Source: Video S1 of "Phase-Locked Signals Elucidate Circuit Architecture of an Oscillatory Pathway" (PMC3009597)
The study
The authors grow HEK293 cells stably carrying the M3 muscarinic receptor in a microfluidic channel, give them repeated square-wave pulses of the receptor agonist carbachol separated by rest in agonist-free medium, record calcium in single cells, and compare the recordings with mathematical models of calcium signalling.

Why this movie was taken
It shows several neighbouring cells in one field under the same pulsed stimulation. Cells transiently express the calcium FRET probe YC3.60; the image is apparently the pseudo-coloured emission ratio (535 nm/490 nm), which rises with calcium. The colour scale is not given; warmer colours probably mean a higher ratio. Single panel; letters A (beside the cell at left) and B (near the central cells) mark cells to compare. 20x objective, 37°C, images taken every 3 s in the experiments; movie playback speed, clock and scale bar are not given. The pulse settings for this movie are not stated; one example in the paper used 25 nM carbachol, 24 s on and 24 s off. Pulses are not marked in the first or last frame.

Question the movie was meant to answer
How does calcium in each cell change over time during repeated carbachol pulses, and how do the labelled cells compare?

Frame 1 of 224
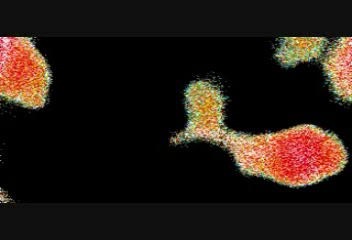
These HEK293 cells carry the M3 muscarinic receptor, which turns carbachol into a calcium signal. The bound receptor activates Gq and phospholipase C-β, which makes IP3, and IP3 opens its receptors on the endoplasmic reticulum so that stored calcium floods the cytosol. SERCA and plasma-membrane pumps then clear it, while entry from outside helps refill the store. Calcium itself first promotes and then inhibits IP3 receptor opening, and M3 receptors can desensitise. Repeated pulses therefore test how fast the pathway recovers: a cell still refractory when the next pulse arrives may respond weakly or not at all.

The cells start from unequal probe readings. The large tapered cell and the cell at the left edge read high in their bodies, whereas the small upright cell touching the tapered cell's process reads lower, as do the thin processes. Because pulses are not marked, I can't tell whether this is rest or an ongoing response. Some of the difference could reflect cell thickness or probe level if brightness influences the display, so each cell is best compared with itself over time. The empty-looking space may hold untransfected cells, since expression is transient. One frame cannot show whether the touching cells share signals.

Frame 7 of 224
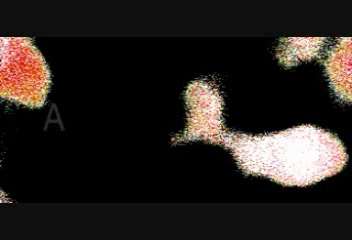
Three cells now release calcium, probably because the first carbachol pulse has arrived and IP3 has reached the level that opens the endoplasmic reticulum channels. The tapered cell fires first: its YC3.60 ratio jumps between one recorded image and the next, strongly in the narrow part beside its process, then climbs until most of the body is near the top of the scale. Such a steep rise fits calcium promoting further IP3 receptor opening. The opening frame therefore precedes the steep phase, but it need not show rest: the tapered cell may already have been on the slow foot of its rise.

The small upright cell and the upper cell rise one image later. Calcium or IP3 could pass through the contact with the tapered cell, but the upper cell has no visible contact with it, so different latencies explain the order more simply. Cell A and the cell at the opposite edge barely change. The latter lies next to a responder, so late agonist arrival is unlikely to be its reason; lower sensitivity or a longer delay is more plausible.

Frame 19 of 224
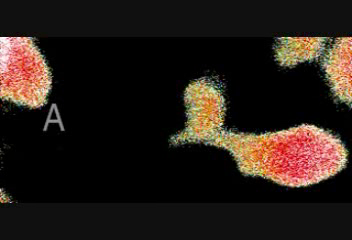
Cell A does respond, only later, so its quiet state in the last note was a longer latency, not insensitivity. Its YC3.60 ratio starts up as the small upright and upper cells peak, then nears the top of the scale one recorded image later, when those two have already slipped slightly. A later crossing of the IP3 threshold would explain this, from fewer receptors, fuller buffering or slightly later carbachol arrival. The cell at the opposite edge rises only modestly.

All the strong responders then fall together within about two images, despite their staggered starts. That shared timing suggests carbachol washout, with IP3 falling, release channels closing and SERCA and plasma-membrane pumps clearing calcium; calcium inhibition of the IP3 receptors probably contributes. The tapered cell's narrow part drops ahead of its thick body, perhaps because it has more membrane per volume, though thickness may affect the display. Its plateau is near saturation, so its true peak is hidden.

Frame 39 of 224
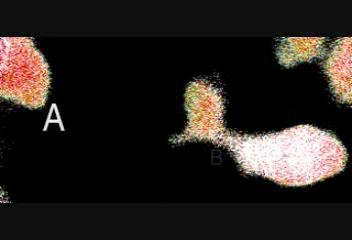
The tapered cell, which the new B probably marks, fires again and so has recovered from its first response. Its YC3.60 ratio settles to a steady level below its opening reading, so the opening frame had probably caught the start of the first rise. It then climbs again to near saturation, probably because a second carbachol pulse has arrived. During the rest, its IP3 receptors must have escaped calcium inhibition and SERCA must have refilled the store enough for another strong release.

The rise again leads in the process and narrow part, and reaches most of the body one recorded image later. A repeated starting site suggests stable local geometry: a thin region has more membrane making IP3 per volume of cytosol, and calcium-induced release could then carry the signal into the body. The cell at the opposite edge begins a modest rise early this time, and the small upright cell starts one image after the tapered cell. Cell A is just starting up in the latest image and the upper cell has barely moved. A again lags B, but only by about one image this time, so it has not missed the pulse.

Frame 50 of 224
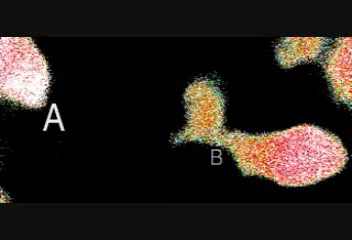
Cell A and the upper cell now answer the second pulse strongly. Both jump in a single recorded image while the tapered cell, B, saturates and the small upright cell climbs. B thus leads A again, which suggests a stable difference between the cells, such as receptor number or IP3 receptor sensitivity, but A's lag is about half as long as in the first response, so its readiness to release can change from pulse to pulse.

The cell at the opposite edge dips for one image as the others peak, then returns to its modest plateau. Its weak release therefore continues while the others are active, with at most a brief fluctuation.

Recovery then runs in order: the upright cell and B's narrow part dim first, the upper cell drops abruptly, and B's thick body lags. Cell A stays near saturation longest, for four images rather than the single one of its first response, and remains high at its lower end. The clustered falls again fit washout, but A's starting earlier and stopping later makes this a much larger response than its first. So far, A and B each respond once per apparent pulse.

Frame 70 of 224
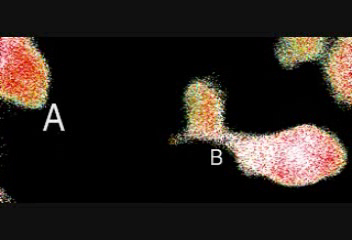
Cell B has recovered and is firing a third time, while A still rests. After the second response, B clears most of its excess calcium within about two recorded images; A follows one to two images later and takes longer, so its rest before this pulse is shorter. B's YC3.60 ratio then stays low and steady until its process and narrow part rise. One image later its narrow part and body are both well up, with the far end lagging. This third start at the process end strengthens the idea of a fixed initiation site, with calcium-induced release carrying the signal into the body.

B's onsets have been roughly evenly spaced, as expected if pulses drive each release, although intrinsic oscillation could look similar without pulse marks. The cell at the opposite edge rises modestly, and the small upright cell begins to rise along its base and the side toward B's process. That could be spread through contact, or B's process overlapping it. A and the upper cell have lagged before, so their quiet is not yet a missed pulse.

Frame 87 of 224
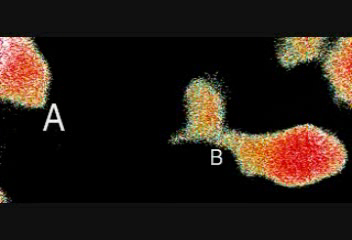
Cell A answers the third pulse, but later, more briefly and more weakly than the second, while cell B again gives a full response. A's YC3.60 ratio starts to rise only after B has saturated. It levels off below the near-saturation of its first two responses and is almost back to rest as B clears. A has probably not fully recovered: it cleared calcium last after the second response, so it had less rest before this pulse. IP3 receptors still inhibited by calcium, an underfilled store or reduced M3 signalling could each delay and blunt release; the ratio cannot separate them. B stays high for as long as before, about five recorded images, so it shows no sign of weakening, although saturation hides its true peak.

The small upright and upper cells rise together and saturate one recorded image after B, so contact with B gives no obvious advantage. The edge cell stays modestly raised until the shared fall. B's narrow part again clears before its body, and the clustered decline again fits washout.

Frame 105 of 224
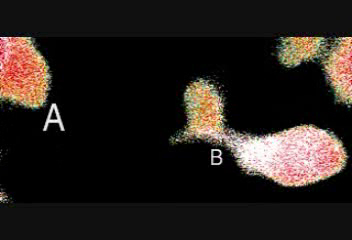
Cell B recovers fully and fires a fourth time, while cell A is still almost quiet. After the third response, B's YC3.60 ratio settles at its usual low level. It then rises modestly, first in the process and narrow part, and one recorded image later surges to near saturation there, with the far end of the body still behind. The gradual foot followed by a steep jump fits IP3 building to threshold before calcium-induced release takes over. B's onsets remain about evenly spaced, so its rest is long enough to restore the store and relieve IP3 receptor inhibition.

The edge cell starts its modest rise at least as early as B, which suggests that carbachol is already present. The small upright cell is just beginning to rise, mainly at its base, and the upper cell hardly changes.

A drifts down slightly through a longer rest than before the third pulse and shows at most a faint upturn in the latest image. It usually lags B, but after its weaker third response this pulse will test whether it is still refractory.

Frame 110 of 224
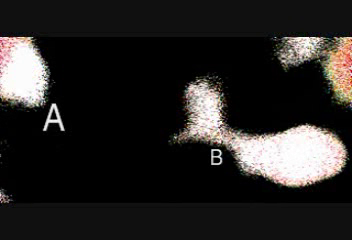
Cell A has regained its capacity for a strong release, so its weak third response was a temporary state rather than the start of steady desensitisation. Its YC3.60 ratio jumps as B's body nears saturation, less than one recorded image behind B instead of two to three, and most of A saturates one image later; the upper inner part lags, unless that is an overlapping neighbour. The weak third release probably helped: less calcium left the store, and A was near rest sooner, giving its IP3 receptors longer to escape inhibition and letting release start earlier. Saturation prevents a comparison of true peak sizes.

The small upright and upper cells rise in step with A, over the same two images, despite only one touching B. Shared carbachol with similar latencies explains this better than spread between cells.

The edge cell dips sharply for one image while the others climb, then is back on its modest plateau in the next. As in the second response, this is a brief fluctuation, not the end of its release.

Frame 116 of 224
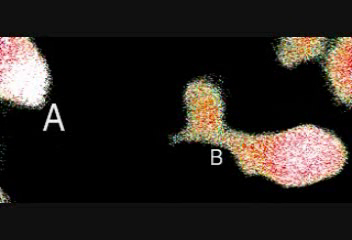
Cell B and its neighbours are now clearing calcium, while A keeps its own high. The small upright cell, the upper cell and B's process dip slightly first, then the first two and B's narrow part fall steeply one recorded image later. B's thick body is only partway down. This fits carbachol washout, with IP3 falling and pumps outpacing release, although saturation may have hidden an earlier decline in B's body.

A stays near saturation over its lower side, and only its upper part slips slightly. Its IP3 receptors may be staying open longer, or its pumps may be slower to clear the load. A also lingered after its strong second response and then answered the third weakly. If long release leaves it less time to recover, its next response could be weak again, giving a strong-weak alternation that B doesn't show.

The edge cell eases slightly and then holds while the others fall, so its earlier dip was not a sustained self-limited decline.

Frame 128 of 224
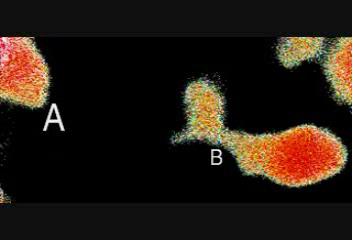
Cell A now clears its calcium too, but later and more slowly than B, leaving it less time to rest before any further pulse. B's thick body loses most of its remaining excess in one recorded image, then drifts down to its usual resting level. A leaves saturation during B's steep drop, falls again in the next image and reaches its own resting range only at the end. Its release therefore probably shut down soon after B's, perhaps as IP3 fell after washout, rather than persisting long. The tail could reflect slower pumping, a larger calcium load, lingering IP3 or slow calcium unbinding from YC3.60.

A's lower side, which had stayed highest, now drops below its upper inner part, which reads higher in every rest and may belong to an overlapping neighbour. The small upright and upper cells are already near rest, and the edge cell sinks to its own low level. No cell has started a fifth response, so A's possible strong-weak alternation remains untested.

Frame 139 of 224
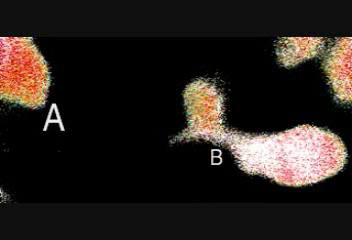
Cell B has recovered again and is firing a fifth time, while A remains at rest. B's YC3.60 ratio stays low and steady, then rises in the process, narrow part and body. One recorded image later the narrow part and much of the body are near saturation, with the far end and lower margin behind. The same two-step rise and leading region support IP3 building to threshold at a fixed site before calcium-induced release takes over. B's onset again keeps its regular spacing.

The edge cell rises modestly with B; the small upright cell, mainly at its base and side, and the upper cell follow slightly one image later.

A settles during the rest and shows no rise yet. A sliver of another cell on A's side of the field seems to rise with B; if so, carbachol has probably arrived there, and A's delay is more likely its own. Its possible strong-weak alternation is still untested.

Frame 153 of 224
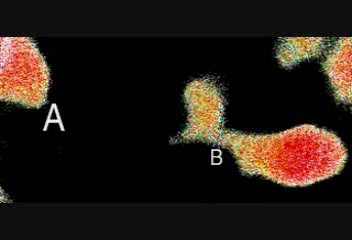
Cell A answers the fifth pulse weakly, which supports the strong-weak alternation suspected since its long fourth response. Its YC3.60 ratio creeps up over about three recorded images while B is saturated. It peaks well below A's earlier near-saturation, just as B begins to dim, then falls with B. A never makes the steep jump of its strong responses, so calcium-induced release probably didn't take hold before carbachol washout. Incomplete recovery of IP3 receptors from calcium inhibition would fit; an underfilled store or reduced M3 signalling remains possible. A has now given early, long-held responses to the second and fourth pulses and late, brief ones to the first, third and fifth, so timing and duration alternate as well as size.

B saturates fully again, so both cells follow the pulses but A alone varies visibly. The small upright and upper cells also rise steeply, then fall to near rest within about two images, showing that carbachol was effective elsewhere. B's narrow part again clears before its body. The edge cell stays modestly raised, with small fluctuations, until the shared fall. A's small release may again leave it better recovered for a sixth pulse.

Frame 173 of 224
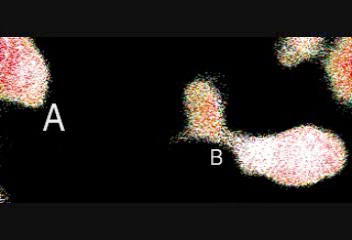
Cell A has recovered its steep release for the sixth pulse, as the strong-weak alternation predicted. It stays at rest while B begins to fire, then its YC3.60 ratio jumps in one recorded image, well above its whole fifth response and still short of saturation, with the upper inner part lagging as in the fourth response. A is now less than one image behind B, the shortest lag so far. The small fifth release probably left more calcium in the store and let A reach rest sooner, freeing more IP3 receptors from calcium inhibition, so that less IP3 and less time were needed to trigger release. Steady desensitisation would not restore the response this way, though cycling M3 signalling isn't excluded.

B rests low and steady, then fires on schedule, with its process and narrow part leading and the whole body well up one image later. The upright cell begins to rise with A, mainly at its base, and the upper cell is only starting. The edge cell shows only a small early rise with B. The same apparent pulse thus drives B every time, while A's response depends on its recent history.

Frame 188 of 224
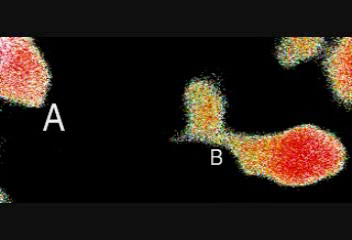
Cell A completes a strong sixth release and then clears later than cell B, repeating the sequence that preceded its weak fifth response. Its YC3.60 ratio saturates over the lower, outer side as the small upright and upper cells surge, and stays there for three recorded images.

Those two cells and B's narrow part then fall steeply while A stays saturated; B's thick body only begins to dim. One image later B's body drops sharply and A leaves saturation. By the end B is near rest, while A has fallen further but its upper inner part remains higher. This fits washout, with A releasing longer or pumping more slowly. A therefore gets a shorter rest, and if its IP3 receptors stay partly inhibited, a seventh pulse should evoke a late or weak response.

The edge cell again dips during the others' peak, returns to its modest plateau as their fall begins, and then declines with them. Such dips have also come in the second and fourth responses; they are small and brief, so noise in the ratio isn't excluded.

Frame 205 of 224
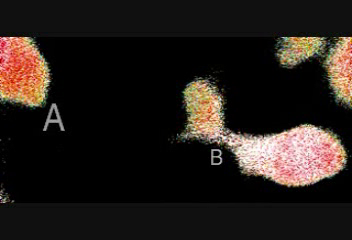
Cell B has recovered and is firing a seventh time, while cell A has spent most of the rest shedding the tail of its sixth response. B's YC3.60 ratio stays low and steady, rises modestly along the process and body, then one recorded image later surges to near saturation in the narrow part and steeply through much of the body, with the far end behind. This repeats the slow foot and steep jump, again on schedule, so B's store and IP3 receptors recover in each rest.

A drifts down gradually until B fires, its upper inner part still higher, and shows no new rise. Because its decline takes up most of the rest, its IP3 receptors have probably had little time at low calcium, which favours a late or weak seventh response. That remains untested, since A normally lags B.

The edge cell rises modestly with B, and the small upright cell starts at its base and the side toward B. The sliver on A's side has appeared to follow B's earlier rises, so late carbachol arrival is an unlikely reason for A's delay. The upper cell is still quiet.

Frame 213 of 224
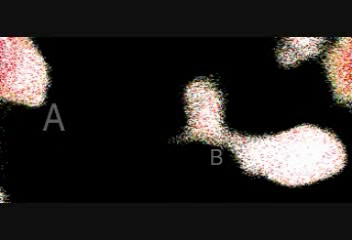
Cell A answers the seventh pulse late, as its alternation in timing would predict, but more steeply than its fifth. Its YC3.60 ratio stays near rest while B saturates and the small upright and upper cells surge. It then rises modestly and, one recorded image later, jumps toward saturation along its lower, outer side, with the upper inner part lagging. It is about two images behind B, as in its first, third and fifth responses, whereas in the second, fourth and sixth it was within about one. Its size already exceeds the weak fifth response, although its peak may not have been reached.

A's short rest probably costs it time first: with some IP3 receptors still inhibited by calcium, or the store underfilled, IP3 would need longer to trigger calcium-induced release. Near that threshold, a small difference in timing could decide how far release gets before washout, so the size of the late responses can vary.

B's body stays saturated, while its process and the upright cell dim slightly, perhaps an early sign of washout. The edge cell holds its modest rise throughout this time.

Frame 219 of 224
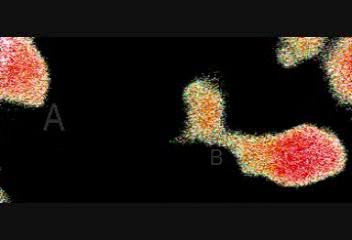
Cell A's seventh release is cut short: the late rise in the last note was its highest recorded point, and A now falls together with cell B instead of lingering. It peaked above its weak fifth response, near the size of its third, and without the full, held saturation of the sixth. Its late responses are therefore graded in height, but the alternation holds across all seven pulses: odd responses start late and end early, even ones start early and linger. Calcium-induced release probably took hold just before carbachol washout, leaving little time before IP3 fell.

The shared decline again fits washout. The small upright cell, the upper cell and B's narrow part drop steeply in one recorded image; B's thick body only leaves saturation then, and falls sharply in the next. B thus completes seven responses for seven apparent pulses.

A's upper inner edge falls less than its lower side, so it again ends up higher; an overlapping neighbour or slower local clearance could explain this. The edge cell falls with the others this time.

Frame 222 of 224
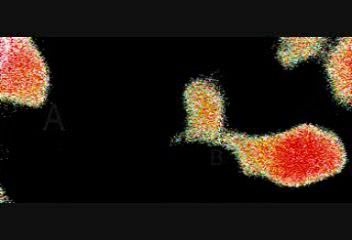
The cells are in the slow tail of recovery from the seventh response, with no eighth release begun. Only one new recorded image appears here: B's thick body loses a little more of its excess YC3.60 ratio, while its narrow part, the small upright cell and the upper cell ease toward rest. After the steep fall, this gentler decline fits release channels that are mostly shut, with pumps clearing the remaining calcium, though slow calcium unbinding from the probe could contribute. The edge cell also eases toward its low level.

A's lower, outer side falls further, but its upper inner edge stays higher, as it does in every rest. That supports an overlapping neighbour or a lasting local difference over a special event in this response.

So far, B has fired strongly seven times at regular intervals, whereas A has followed each apparent pulse later, alternating between late, brief responses and prompter, long ones. Under shared stimulation, that difference probably reflects how far A's release machinery recovers between pulses, since each long response leaves it a shorter rest.

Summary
These HEK293 cells turn carbachol into calcium signals: M3 receptors drive Gq and phospholipase C-β, IP3 opens endoplasmic reticulum channels, and calcium first promotes, then inhibits, further release. Pumps then clear the cytosol and refill the store. The movie has no clock, so I give times as frames; each recorded image fills about three.

Cell B fires strongly seven times, crossing half-height near frames 3, 36, 69, 103, 136, 170 and 203, about 33 frames (11–12 recorded images) apart, and the first frame already catches the foot of the first rise. Each YC3.60 rise begins in the process or narrow part and then reaches the body, and each fall leaves the thick body for last (frames 116, 185). Cell A follows later each time. Its second, fourth and sixth responses start within about one image of B and stay near saturation for three or four images (42–50, 110–116, 176–182). Its first, third, fifth and seventh start two to three images behind B and are brief, peaking at frames 13, 79, 148 and 213. The small upright and upper cells follow every pulse, while the edge cell rises only modestly. Clustered falls probably mark washout. By frame 222 the cells are returning toward rest, with no eighth release seen.

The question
The movie answers this partly. Cell B gives one near-saturating response per apparent pulse, at regular intervals and of constant duration, and returns to a similar low level. Cell A also responds seven times and misses none outright, but its responses alternate: small (frame 13), large (44), small (79), large (110–116), very small (148), large (176–182), small (213). The first is small in duration rather than height.

Pulses are unmarked, so pulse-following is inferred. Separate cells staying in step through seven cycles makes a shared drive much likelier than independent oscillation. The letter B lies by the contact between two cells, but both follow every pulse. Saturation hides true peaks, especially any decline in B. The mechanism, whether IP3 receptor inhibition, store filling or M3 signalling, cannot be separated here.

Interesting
A's response depends on its history. After each long response it has only about five images of rest before B's next rise, and then responds late and briefly; after each brief one it has six to seven, and then responds early and long. I'm fairly confident of the pattern, less of the cause. Models of paced heart cells produce such alternation from slow recovery of release channels or from alternating store load (PMC3563653), and work on HEK293 cells under carbachol describes recovery from negative feedback after each spike (PMC12373179). Varying the rest while measuring store calcium, and releasing caged IP3 to bypass the receptor, would test it.

B's release repeatedly starts in its process and narrow part. A high membrane-to-volume ratio could make a fixed initiation site, or licensed IP3 receptor clusters could, since elementary release recurs at a few immobile clusters beneath the membrane in HeLa cells (PMC8302619). I'm fairly sure of the order, less of the cause, since thickness and the overlapping neighbour may matter. Faster confocal imaging with local uncaging of IP3 would test it.

The edge cell keeps a modest plateau through each response and falls with the others, with brief dips (frames 44, 107, 176) during the second, fourth and sixth. They could be weak local dynamics or noise. Confidence is low. Unsaturated traces at several carbachol doses, with pulse marks, would help.

